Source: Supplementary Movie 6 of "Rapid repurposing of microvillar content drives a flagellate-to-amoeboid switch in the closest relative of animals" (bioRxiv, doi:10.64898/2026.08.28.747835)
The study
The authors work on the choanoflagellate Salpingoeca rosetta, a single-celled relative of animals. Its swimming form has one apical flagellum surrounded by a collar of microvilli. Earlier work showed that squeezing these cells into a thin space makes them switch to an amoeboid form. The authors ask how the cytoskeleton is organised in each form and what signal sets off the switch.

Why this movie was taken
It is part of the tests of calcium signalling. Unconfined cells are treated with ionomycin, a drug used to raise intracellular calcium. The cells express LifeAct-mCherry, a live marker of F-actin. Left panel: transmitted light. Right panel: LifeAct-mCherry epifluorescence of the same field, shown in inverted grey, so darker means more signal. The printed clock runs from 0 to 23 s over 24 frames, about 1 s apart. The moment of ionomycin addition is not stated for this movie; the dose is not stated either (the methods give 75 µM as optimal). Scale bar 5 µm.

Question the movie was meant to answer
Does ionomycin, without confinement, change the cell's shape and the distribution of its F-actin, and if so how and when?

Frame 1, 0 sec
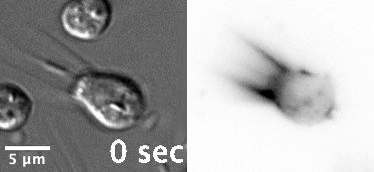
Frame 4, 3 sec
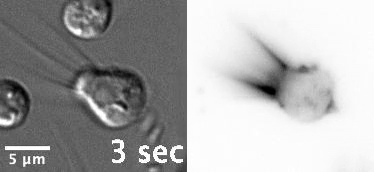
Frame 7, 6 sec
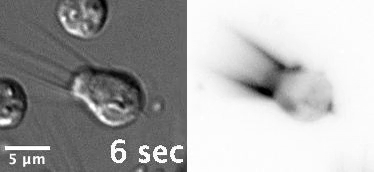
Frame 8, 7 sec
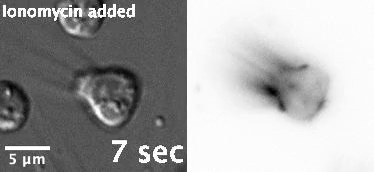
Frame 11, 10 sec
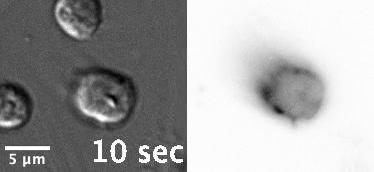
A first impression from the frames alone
Cortical F-actin beside the collar may travel repeatedly from the collar base toward the shoulder, every 3-4 s, before and after the drug. Seen: before the label the patch is away from the collar at 0 s, faint at 1 s, next to the collar base at 2 s, an outward row at 3 s and a streak along the body at 4 s. It is nearly gone at 5 s, back at the collar base at 6 s, and again has an outward-weighted tip at 7-8 s. After rounding, the densest signal on this side is shoulder-ward at 14, 20 and 23 s and more weakly at 17 s, with positions nearer the old collar between. Inference: this may be a recurring actin wave or rearward-moving ruffle rather than random turnover, and its generator may survive loss of the collar. Actin waves and excitable cortical assembly are known in other cells. With 1 s sampling, few cycles and some cell drift or tilt, both the period and the direction are tentative.

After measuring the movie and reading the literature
Actin patches flicker beside a choanoflagellate's feeding collar
In one choanoflagellate cell, patches of actin below the feeding collar come and go between one-second frames, but this slow film of a single cell cannot show that they form a regular wave travelling toward the cell's shoulder.

The tests a wave claim needs come first. A significant period was not found. Direction is borderline at best. Tilt was not tested successfully. No second ionomycin LifeAct cell is available, and the two other LifeAct movies do not show cycling. What remains is narrower: in one cell, actin patches beside the collar appear and disappear between frames.

Before ionomycin the body of this cell holds little actin, as the paper says, but the edge below the thinner collar flank is busy. A patch stands 78-113 grey levels above cytoplasm in 5 of 7 frames and about 20 in the other two, at 1 and 5 s. The cell shifts by at most a pixel per frame from 3 to 6 s, so sliding does not explain the loss and return at 4-6 s. Similar patches are seen on the same side from 13 s, after the collar has gone.

The first reader described the frames well, but the travelling reading is weak. Of 16 measurable steps, 11 go outward and 4 inward. Yet the 5 s position lies at my search limit beside the collar. When DIC shift replaces the right edge as reference, the 3-4 s step almost vanishes; 2-3, 19-20 and 21-23 s stay outward. Period tests give p = 0.14 to 0.92; the test catches a synthetic 11-point sawtooth nine times in ten but has little power on seven pre-drug frames. Step asymmetry gives p = 0.06 to 0.39 with 35% power, and outward steps after the drug number 5 of 10, p = 0.63. At one frame per second, fading plus new assembly looks the same as movement.

The clock is also unsafe. By eye, Figure 2J matches 1 s and 20 s of this movie, but its stamps are 40 s apart. Movie 5 has black frames at drug addition; Movie 6 may have had time cut. A period in seconds, and continuity across the label, cannot be claimed.

In the other two LifeAct movies a neck-flank tongue is clear in one cell and suggestive in the other, changing slowly; both films are dimmer.

The paper shows static counterparts: neck fibres, foci and a collar-base phagocytic cup. The nearest opened paper, PMC4012994, reports phagocytosis at the collar base and a skirt in thecate cells. Short-lived ruffle, cup or endocytic actin is the simplest account, joined after the drug by reabsorbed collar actin. That is inference: there is no membrane marker, and DIC shows no clear protrusion. Imaging untreated cells at 10-20 frames per second with a membrane marker would decide.

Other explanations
(1) Recurring outward-travelling actin wave or ruffle: about 15%. For: outward displacement at 2-3, 19-20 and 21-23 s survives correction by DIC shift. Against: no significant period, outward-step count p = 0.63, 3-4 s nearly stationary after that correction, 0 of 2 other movies cycle, and 1 s sampling cannot keep patch identity.
(2) Tilt, roll or focus bringing fixed actin ridges in and out of a single epifluorescence plane: about 12%. For: 8 px cell shifts at 12 and 22 s; vacuole tracking failed, so tilt was not tested successfully. Against: patch vanishes and returns at 4-6 s with the cell almost still.
(3) After the drug only, collar actin folding into the new cortex: about 8% as sole account of the post-drug patches, likely a contributor. Against as a full account: patches precede the label.
Clock caveat: Fig 2J appears to be this cell. By eye its stills match 1 s and 20 s of the movie, 19 s apart on the clock but stamped -00:05 and 00:35, 40 s apart. Movie 5 has 3 black frames around drug addition, Movie 6 none, and its largest frame change is 6-7 s. A cut of about 20 s or an interval other than 1 s is possible.

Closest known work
Nearest opened: PMC4012994 (passages read). S. rosetta phagocytosis at or near the collar base, a refractile mass extending over about 20 s on average (n = 8), and a lamellipod-like collar skirt in thecate cells. Same place and plausible structure; it gives no live actin and no second-scale turnover in the passages read.
PMC7895527 (opened, passages): LifeAct-mCherry in confined S. rosetta, actin re-entering blebs. Same marker; no neck patches or waves in the passages returned.
Not opened, abstracts only: PMC4289068 (repeated circular dorsal ruffle waves in fibroblasts), PMC5762918 (fast cortical waves in immune cells), PMC7850500 (theory of excitable actin waves).
Left as new: frame-to-frame live turnover of neck actin patches in one S. rosetta cell. A travelling wave is not established. Six searches returned no choanoflagellate actin wave.

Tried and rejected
Mask-centred polar kymograph: mask included the collar, so pre-drug angles are unusable. Circle fit: unstable before 8 s. First drift script failed on a library argument, replaced in a check. Centroid including collar signal biased pre-drug values; restricted trace in a check reported instead, but the permutation tests were not rerun on it. Vacuole landmark tracking failed, so tilt is untested. DIC search for a protrusion under the patch: none clear. Movie 1 lower-flank length too noisy. Missing tests that need new data: faster imaging, membrane marker, inhibitors, a second ionomycin LifeAct cell.

